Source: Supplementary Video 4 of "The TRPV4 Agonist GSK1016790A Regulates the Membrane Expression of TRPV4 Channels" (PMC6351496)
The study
TRPV4 is a calcium-permeable cation channel. The authors use TIRF microscopy, calcium imaging, BRET and surface biotinylation in HEK293 cells and human endothelial cells to ask how the selective agonist GSK1016790A (GSK101) affects trafficking of the channel, and which signals control it.

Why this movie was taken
It belongs to a set comparing untreated cells, agonist alone, the dynamin inhibitor dynasore alone, and dynasore plus agonist. This is the agonist-alone condition. Live HEK293 cells stably express TRPV4 tagged with the fluorescent protein Venus (shown in grey). TIRF lights only a thin layer at the cell base, so brightness reports tagged channel at or very near the plasma membrane there. Single panel after an opening title card. A 'GSK101' label with an arrow is at upper left; its exact meaning is not explained. The methods give acquisition at 10 Hz and 37°C. A clock is printed at lower right, cut off by the frame edge, so its units are unsure. Scale bar 5 µm.

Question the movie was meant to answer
What happens, if anything, to the TRPV4-Venus signal near the membrane when cells receive GSK101 without a dynamin inhibitor?

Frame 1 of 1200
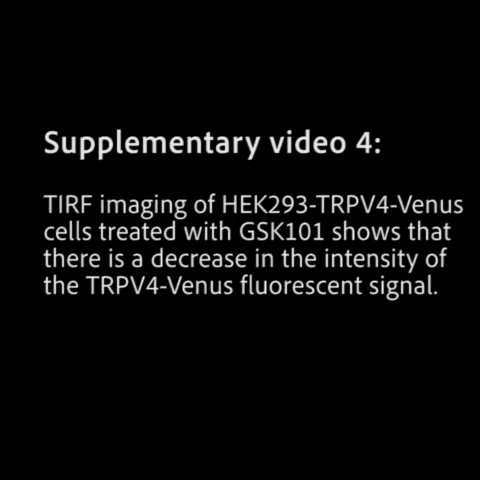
The system is the TRPV4 channel population in the basal membrane of HEK293 cells. TRPV4 assembles as a tetramer, and when it opens, calcium and sodium flow into the cell; from other work, warmth, cell swelling, lipid messengers and the agonist GSK101 can all open it. How strongly a cell responds depends partly on how many channels sit at its surface, a number set by the balance between exocytic delivery and endocytic removal. Calcium entering through open channels could alter that balance, for instance by promoting channel retrieval and so limiting a potentially toxic calcium load. Dynamin pinches many endocytic vesicles from the membrane, and it is left uninhibited here, so this route should be available.

The Venus tag reports channel within roughly 100 nm or so of the coverslip, whether inserted in the membrane or held in vesicles just beneath it. Dimming could therefore mean internalization, but also the cell base lifting, bleaching, or acid quenching of Venus.

No cell is visible yet, so the resting state cannot be judged. The title card states the authors' conclusion, that TRPV4-Venus intensity falls with GSK101; the coming frames must show where and how fast.

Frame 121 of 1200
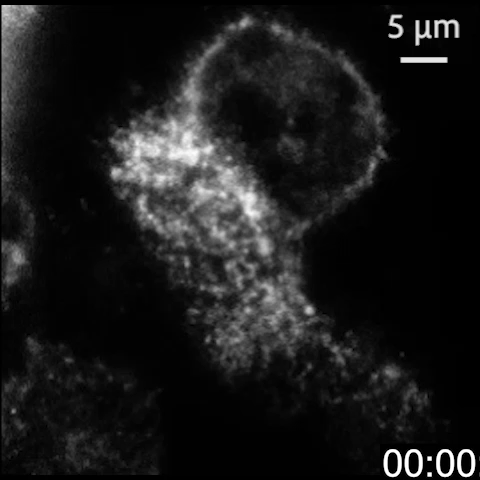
The cells now come into view with abundant TRPV4-Venus at their bases, giving the starting state against which any agonist effect must be judged. The clock reads zero and the GSK101 label is absent, so this is probably before agonist, though the movie does not say so.

The central cell holds its channel in a dense mottled mesh with brighter clumps. This could be channel clustered in the plasma membrane, membrane folds, or channel in vesicles and cortical ER just beneath; overexpressed TRPV4 often partly remains in the ER in other work. Its adjoining rounded part, about 20 µm across, carries TRPV4 mainly as a thin rim around a dim interior. Probably the membrane there curves away from the glass and we see its side wall, which would mean some light reaches beyond the strict TIRF layer. Whether this is a second cell or a large bleb is unclear.

Neighbouring cells are dimmer, from lower expression or looser attachment. The mesh is therefore the best place to follow channel loss; one image cannot show turnover.

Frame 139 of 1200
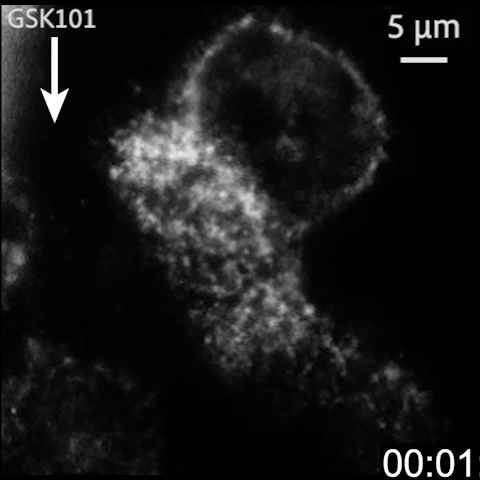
The TRPV4 population is still essentially at its resting state, and the GSK101 label has only now appeared as the clock reaches 01, probably marking agonist addition. This interval therefore serves as a baseline, but at about one clock unit it is too short to fix a resting rate of loss.

The channel-rich base of the central cell keeps its outline and its main bright regions, while the fine mesh within it rearranges. TRPV4-carrying structures are thus probably mobile before stimulation, through vesicle traffic, shifting cortical ER or ruffling membrane; the movie cannot separate these. A brief softening of the mesh recovers, so it is more likely a focus or frame-averaging effect than channel redistribution.

The mesh, the rounded part's interior and the weakly expressing neighbour all end about 10 to 17% dimmer, and the haze at the field's edge dims with them. Because this shared loss begins before the label, flicker, bleaching or a small focus change could explain it, and it should not be credited to GSK101. An agonist effect would need a loss from the bright mesh that clearly outlasts and exceeds this one, which has not happened yet.

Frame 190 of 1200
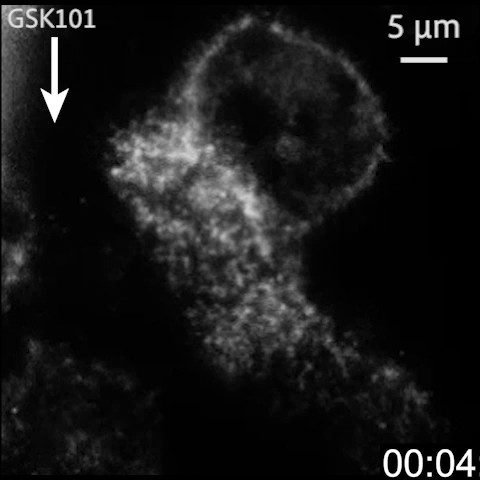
The TRPV4 population thins gently but steadily at the cell base. Between clock 01 and 04 the channel-rich end of the central cell's mesh loses roughly 10 to 15% of its intensity, and the contrast of its clumps falls by a similar amount. The decline is gradual, with no step after the GSK101 label. The cell keeps its outline, so wholesale retraction or detachment is unlikely.

The loss is shared across the mesh: the TRPV4-rich ridge beside the rounded part stays among the brightest regions but dims in proportion, while the smaller clumps keep rearranging. The rounded part's interior and the weak neighbour lose a little too. Early agonist-driven internalization would fit, with calcium entry through opened channels probably favouring retrieval, but bleaching or slight lifting of the base would look similar. No individual vesicle can be followed leaving the membrane.

The timescale matters too: if the clock counts minutes, endocytosis has had time to act; if seconds, substantial removal would be surprisingly fast. For now this is a weak candidate response.

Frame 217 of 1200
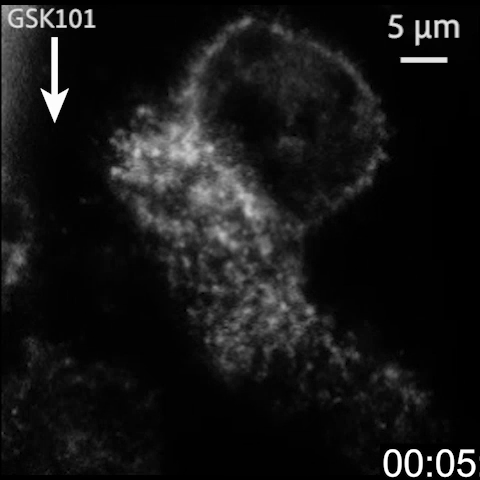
The TRPV4 population at the cell base goes on thinning at about the same gentle rate, with no sign of rapid, wholesale channel removal. The central cell's mesh and the contrast of its clumps each fall by a little under 10%; a deeper dip just after clock 04 is shared by every cell and largely recovers by 05, so it is flicker. The TRPV4-rich ridge beside the rounded part remains, and the small clumps keep rearranging, as they did before the label.

The clearest local change is at the free margin of the channel-rich end, where a TRPV4-bearing knob gradually emerges and stands more than 1 µm beyond the mesh by clock 05. A membrane ruffle or short protrusion coming into contact with the glass would explain this. Calcium entry through agonist-opened channels could remodel the cortical actin there, but HEK293 edges also move spontaneously, so the link is a guess.

This local spreading argues against the whole base lifting away, at least at this end. It also means that local brightness partly follows membrane movement, so endocytic loss must be judged across the whole mesh.

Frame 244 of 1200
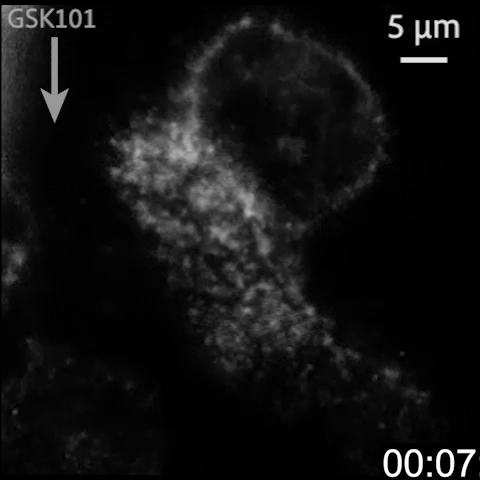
The TRPV4 population near the cell base holds almost level between clock 05 and 07. The central cell's mesh keeps its brightness, apart from flicker, and the contrast of its clumps falls only a few percent. The ridge beside the rounded part stays the richest region and the outline holds, so nothing here suggests that retrieval has speeded up.

At the very end the whole field drops within a single image. The mesh loses about a fifth, while the rounded part's interior, the weak neighbour and the haze at the field's edge lose proportionately more, about a quarter to two fifths. Endocytosis could not strike separate cells and background haze at once; a change in diffuse light or focus explains it better, so this step should not be credited to GSK101.

At the free margin, the TRPV4-bearing knob persists for a while and is nearly gone by 07. The outward spread noted earlier was thus transient, as expected of a ruffle losing contact with the glass.

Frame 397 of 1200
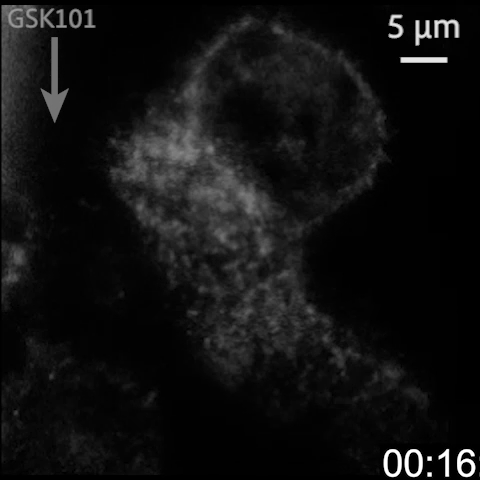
The TRPV4 population at the central cell's base thins substantially, and between clock 07 and 16 its fine organisation fades too. Once flicker is averaged out, the decline is continuous: the mesh loses close to 30% of its intensity over the interval and its clumps lose a similar share of their contrast. By 16 the distinct clumps have become a softer, lower-contrast texture, and even the TRPV4-rich ridge beside the rounded part has weakened, while the cell's outline holds.

The loss is deepest where channel was most concentrated. The rounded part's rim falls by about a quarter, but its interior and the weak neighbour by only about a tenth, so one uniform bleaching rate across the field explains the pattern poorly. Agonist-driven retrieval from clustered membrane pools would fit. But TIRF light bleaches the layer nearest the glass fastest, which would also spare deeper, diffuse signal, and a small focus drift would blur the clumps. Internalization therefore remains one candidate; no vesicle is seen leaving.

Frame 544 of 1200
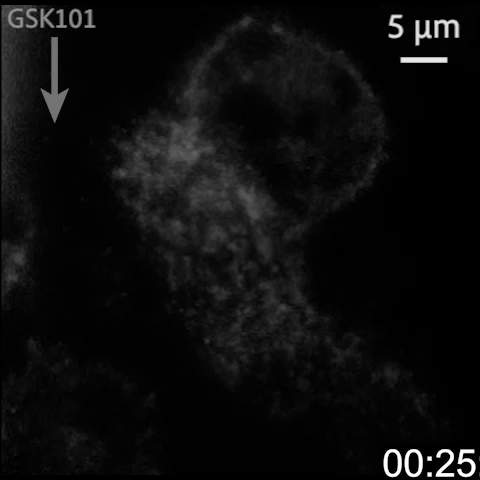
The TRPV4 population near the cell base continues to thin, gradually and without a step. From clock 16 to 25 the central cell's mesh loses about a further fifth of its signal along most of its length, including the sparse tail, and more than a quarter of its contrast. The richest remaining pools lie next to the rounded part, and the cell's footprint is nearly unchanged.

What remains mid-cell looks less like packed clumps and more like short strands and loops with dark gaps between them, and by 25 an elongated strand extends from the ridge beside the rounded part toward the lower end of the cell. Loss of membrane channel could be unmasking TRPV4 in cortical ER or tubular endosomes, though this is a guess. These strands are distinct enough that defocus alone explains the fading poorly.

The rounded part's rim and interior and the weak neighbour fade too, but by only about 10 to 15%. Bleaching could contribute to this shared decline. Agonist-driven retrieval still fits the deeper loss from the mesh, but no vesicle can be followed inward.

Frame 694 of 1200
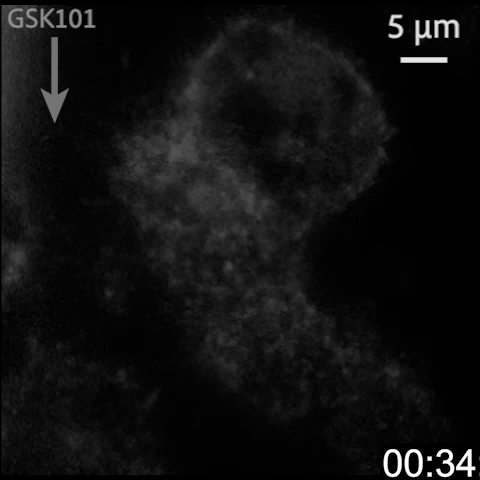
The TRPV4 population near the central cell's base now becomes more evenly spread rather than much sparser. Between clock 25 and 34 the mesh's average signal nearly stops falling, although its brightest pools still fade and its clumps lose a further 10 to 15% of contrast. Diffuse signal returns at the same time: the rounded part's interior and the weak neighbour brighten by about a third from their lowest level, and the dark gaps in the mesh partly fill. The elongated strand breaks up by about 28, so a stable ER or endosomal network was probably not being unmasked.

Dispersal of clustered channel, or its retrieval into vesicles just above the membrane, would fit. However, the gain extends to separate cells and to the dim margins, so more light from deeper in the cells, through focus drift or a change in TIRF depth, would fit at least as well. Bleaching alone would not raise it.

A compact TRPV4-bearing spot stands out mid-cell by 32 and remains at about 34; another has appeared just beyond the flank away from the rounded part and is clear from about 27. Either may be an endosome or vesicle cluster, but neither is seen to arise at the membrane. The cell's footprint holds, so broad retraction does not explain the loss.

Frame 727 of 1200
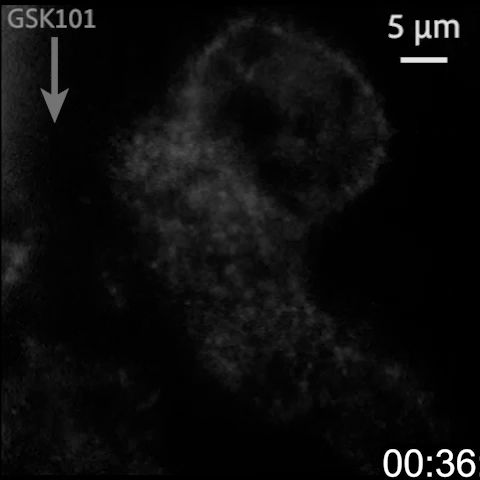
The TRPV4 population near the cell base loses only a little more signal between clock 34 and 36, mostly in the last moments and within the range of earlier flicker. The neighbours, the rounded part's interior and the haze at the field's edge dim as well, so bleaching or focus change could account for much of it.

Small TRPV4-bearing structures still come and go quickly. The compact mid-cell spot has vanished before the clock reaches 35, while the surrounding mesh holds. A vesicle or endosome moving deeper would do this, but it could also have moved sideways or merged with the mesh, and I see no spreading flash that would suggest fusion. A fainter spot appears at the flank away from the rounded part by 36, with no visible path linking the two.

The mesh beside the rounded part remains richest and the footprint is unchanged, so any agonist-driven retrieval is proceeding slowly, without clearing the base.

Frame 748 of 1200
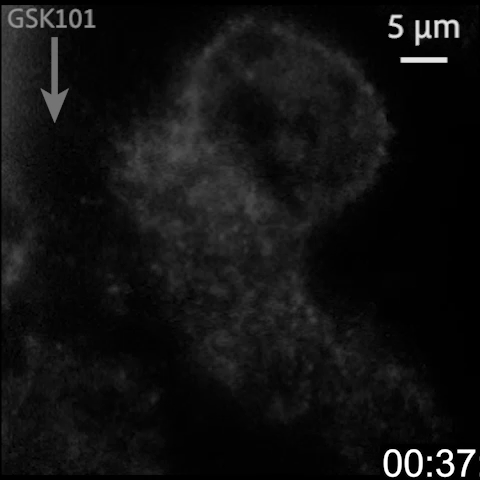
The TRPV4 population near the cell base shows no net loss between clock 36 and 37. The central cell's mesh, the rounded part and the neighbours brighten slightly together, dip near 37 and recover. Channel delivery or retrieval would hardly reverse in step across separate cells, so this is probably focus or illumination flicker. The late drop I noted just before 36 mostly reverses, so it should not count as agonist-driven removal.

Beneath that flicker, fine TRPV4-bearing clumps in mid-cell keep rearranging, while the pools beside the rounded part remain richest and the footprint holds. The faint spot at the flank away from the rounded part stays in place throughout, unlike the mid-cell spot that vanished. It could be a tethered vesicle or endosome, or a stable membrane cluster; nothing shows whether its channel came from the surface.

Any retrieval under GSK101 is therefore too slow to see over this interval, and substantial channel signal remains near the base.

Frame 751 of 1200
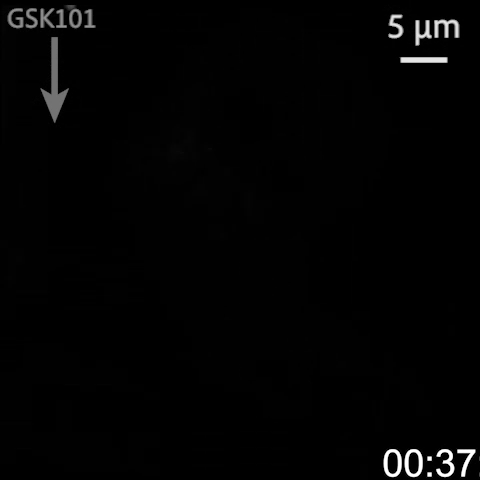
The TRPV4 population has almost certainly not changed here, even though its signal nearly disappears. The central cell, the rounded part, the weak neighbours and the haze at the field's edge all go dark together within three frames, while the clock stays at 37. Endocytosis takes seconds to minutes per vesicle and would empty different cells and membrane pools unevenly. Even abrupt detachment of one cell would not darken its neighbours and the background haze in step. A lapse in illumination or exposure, or a blank frame, is the likely cause, so this loss should not be credited to GSK101.

Only a trace survives, over the pools beside the rounded part that were richest before, and it is too faint to measure channel. If the mesh returns at its earlier brightness and arrangement, that would confirm the channel stayed in place. Until then, the slow, partial thinning already seen remains the only candidate agonist response.

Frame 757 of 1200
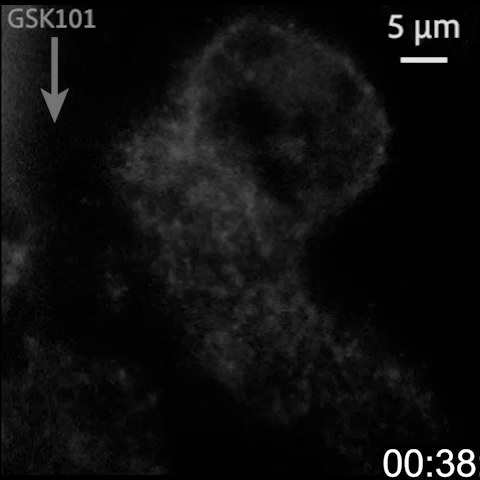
The TRPV4 population was still at the cell base throughout the blackout. By clock 38 its signal is back in the central cell, the rounded part, the neighbours and the haze at the field's edge alike, only a few frames after it vanished. Refilling the membrane would have needed massive exocytosis, synchronised across separate cells and restoring each pool to its old place, which is not plausible. The loss was therefore a lapse in illumination or a blank frame, as suspected, and says nothing about GSK101.

The familiar organisation returns: the richest TRPV4 lies beside the rounded part, whose rim still encloses a dim interior, and the sparser mesh still runs into the tail. The footprint is kept, so the cells did not detach. The pattern then barely changes, so no rapid retrieval is visible. Much TRPV4 thus remains near the base after the earlier slow thinning, though whether in the membrane or in vesicles just beneath it is still unresolved.

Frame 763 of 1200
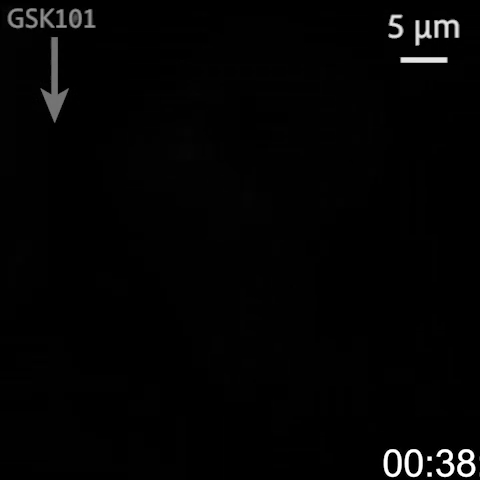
The TRPV4 population is very probably still in place at the cell bases, although its signal has vanished a second time. Until just before the loss, the central cell keeps its richest pools beside the rounded part, whose rim is intact. The mesh holds its brightness, so nothing suggests channel retrieval gathering speed. Then the central cell, the rounded part, the neighbours and the haze at the field's edge all go dark from one image to the next, with the clock still at 38.

The first blackout reversed with every pool back in its old place, so another lapse in illumination or a blank frame is the likeliest cause. Dynamin-dependent endocytosis could not empty separate cells so completely and in step. This darkness therefore adds nothing to the case for GSK101-driven internalization, although the signal's return has yet to be seen.

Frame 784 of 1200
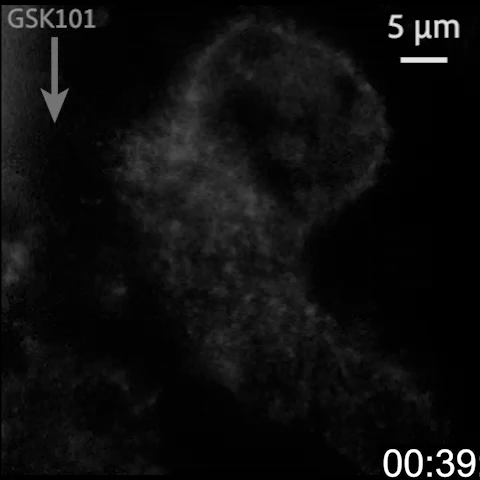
The TRPV4 population did stay at the cell bases through the second blackout, as expected. Its signal returns between clock 38 and 39, after a little over one clock unit, with the same organisation and brightness: richest pools beside the rounded part, a rim around a dim interior, and sparse mesh in the tail.

The pools beside the rounded part and the haze at the field's edge reappear first; the sparser mesh, the rounded part's interior and the weak neighbour lag, with most of the brightness coming in one late jump. This order resembles delivery to a favoured site, but the haze returns just as early, and a common rise in light would reveal the brightest regions first. Exocytosis would hardly restore every pool in separate cells so quickly. The dim intermediate stage makes a simple blank frame unlikely here, so unstable illumination, or a change in TIRF depth, is the better explanation.

Brightness within this gap is therefore a poor measure of channel number, and no agonist-driven retrieval can be read from it. The unchanged footprint shows the cells remained attached.

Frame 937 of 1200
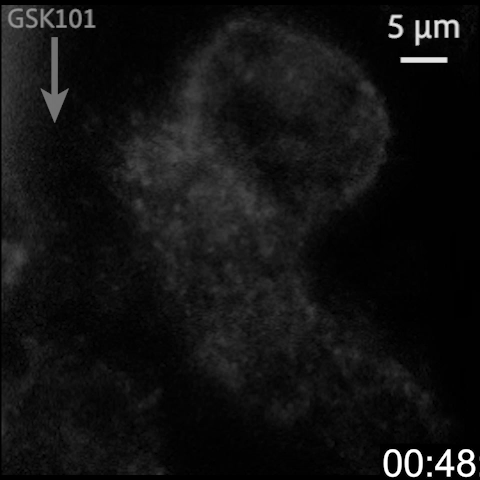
The TRPV4 population near the cell base is close to a plateau between clock 39 and 48, with the slow thinning seen before about 34 no longer clearly advancing. The central cell, the rounded part and the weak neighbours brighten and dim together several times and end near their starting level, which fits unstable light or focus better than waves of delivery and retrieval. Agonist-driven retrieval may have slowed or come into balance with recycling, or may simply be too small to detect against this flicker; bleaching that has spared a residual deeper signal would level off too.

Local organisation still changes. The small TRPV4-bearing spot just beyond the central cell's flank, away from the rounded part, fades between about 44 and 46 and leaves only a faint diffuse patch, even when the cells brighten again, so flicker alone does not explain it. An endosome moving deeper or a membrane contact lifting off the glass would fit; neither is shown. The richest pools remain beside the rounded part and the footprint holds, so much channel still lies near the base.

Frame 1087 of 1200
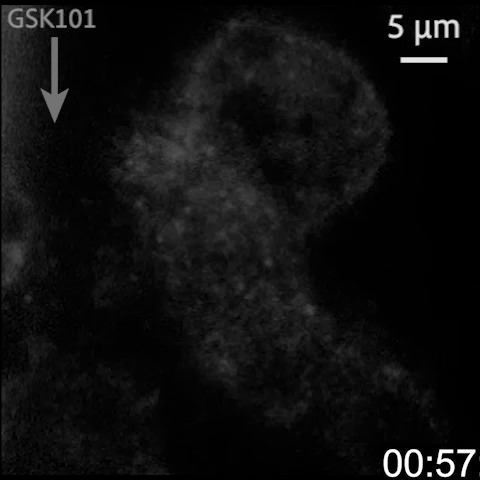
The TRPV4 population near the cell base shows no net loss between clock 48 and 57, so the plateau holds. The mesh, the rounded part and the neighbours brighten and fade together on the way and the contrast of the mesh is unchanged, so the small dips, including one near the end, are flicker. Retrieval balanced by recycling would fit, but so would the absence of any further retrieval once the early loss is over.

Whenever the shared diffuse signal dips, compact TRPV4-bearing spots stand out better. One on the central cell's flank, just below its junction with the rounded part, stays in place throughout; it is not new, having sat there since the first image, and looks clearer at 56 to 57 mainly because the surrounding clumps have faded. A mid-cell spot, by contrast, is distinct only at the end. The lasting one could be a tethered endosome, a clustered membrane pool or a small adhesion fold; the brief one might be a vesicle moving into view. Neither can be traced to channel leaving the surface.

The richest pools still lie beside the rounded part and the footprint is unchanged, so the cells remain attached with considerable TRPV4 near the base.

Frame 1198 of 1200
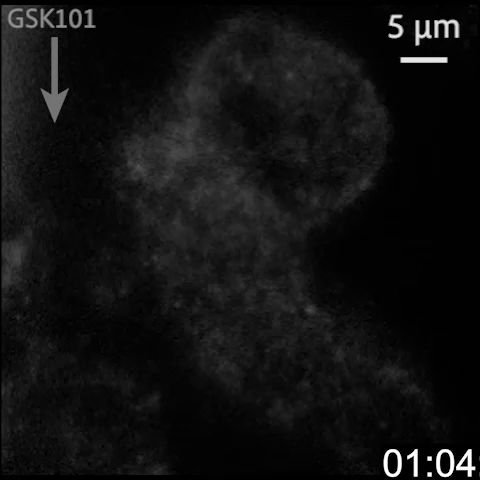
The TRPV4 population ends the recording sparser and more diffuse than it began, but still present across the cell base. Between clock 57 and 01:04 the central cell's mesh shows no net loss of brightness or contrast; it dips with the rest of the field around 01:02 to 01:03 and recovers, so the plateau holds. The mid-cell spot seen at 57 is gone by about 59, consistent with a passing vesicle, whereas the flank spot below the rounded part remains at 01:04, fitting a tethered or membrane-bound cluster.

The mesh now carries a little under 40% of its starting signal and its clumps about a quarter of their starting contrast, whereas the rounded part's interior, after dimming, is back near its starting level. Channel moved from clustered membrane pools to deeper ones would look like this; so would bleaching of the layer nearest the glass combined with more out-of-focus light.

The clock rolls from 59 to 01:00, so it counts minutes or seconds. The 10 Hz acquisition favours seconds, which would make the early thinning very rapid for bulk endocytosis. Calcium-driven retrieval partly offset by recycling is therefore one reading among several, and the other conditions of the set are needed to judge it.

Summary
TRPV4 carries calcium into the cell, and delivery and retrieval together set how many channels sit at the surface. At clock 00–01, around the time the GSK101 label appears, TRPV4-Venus forms a dense, clumped mesh at the central cell's base and a rim around the adjoining rounded part. Fine clumps already rearrange before the label. From the first seconds to about 34 the mesh loses signal, fastest early and then ever more slowly: about a quarter is gone by 07–09, half by about 18, and a little over 60% at the plateau. No step follows the label. Its clumps lose about three quarters of their contrast while the footprint holds to within about 0.5 µm. After about 25, diffuse signal in the rounded part's interior and the neighbours recovers. Retrieval into deeper vesicles is a possible cause, but no vesicle is seen leaving the membrane. From about 36 to 01:04 the mesh shows no further net loss. Two blackouts, at about 37 and 38, restore the same pattern at the same brightness, so they are lapses in imaging rather than channel loss. The clock is probably in seconds.

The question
This movie answers it partly. TRPV4-Venus signal near the membrane falls gradually and incompletely with GSK101, to a little under 40% of its start in the mesh, though channel remains throughout. The companion movies show that falling signal is not specific to agonist: over a similar minute the untreated cell also dims, but less, its brightest areas keeping about 73% and its clump contrast about 90%; the cell given dynasore alone keeps about 64–75% in its bright areas; the cell given dynasore plus GSK101 stays close to its starting level. This order fits a dynamin-dependent loss added by the agonist. But it compares one cell per condition, illumination may differ between recordings, the baseline before the label lasts about one second, and the mesh rearranges no faster than in the untreated cell, so faster bleaching in place is not excluded. In other work GSK101 lowers surface TRPV4 by about 30% at 3 min in HeLa cells (PMC3038856) and within 5 min in HEK293 cells (PMC8395219); a loss half complete in about 9 s would be far faster. Focus drift, lifting of the base and acid quenching could also contribute. The fading of the printed label (clock 06–08) is only annotation, since the scale bar stays constant. Frames 751–753 and 763–785 should be discarded.

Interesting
First, the mesh and the rounded part's rim lose TRPV4 signal while the rounded part's interior dims, then returns to about its starting level (frames 217, 1198). Channel may be moving from the surface to internal pools, or TIRF bleaching of the nearest layer may be combined with growing out-of-focus light, since neighbours and dim margins recover too; I have low confidence in redistribution. The untreated cell's dim areas also gain signal. A membrane dye imaged alongside, or surface-only labelling of an extracellular tag, would separate these.

Second, the early decline gives way to a plateau. A resistant surface pool, recycling, channels in cortical ER, or bleaching down to a residual background could explain this; I am confident of the plateau but not of its cause. Blocking recycling, tagging TRPV4 with a pH-sensitive fluorophore, and a long pre-agonist baseline in the same cell would test it.

Third, a compact TRPV4 spot on the central cell's flank, below its junction with the rounded part, persists in place from the first image to 01:04, whereas mid-cell spots come and go within seconds. It may be a tethered endosome, a membrane cluster or an adhesion fold; my confidence is low. Co-imaging clathrin, Rab5 and paxillin, with photobleaching recovery, would distinguish them.

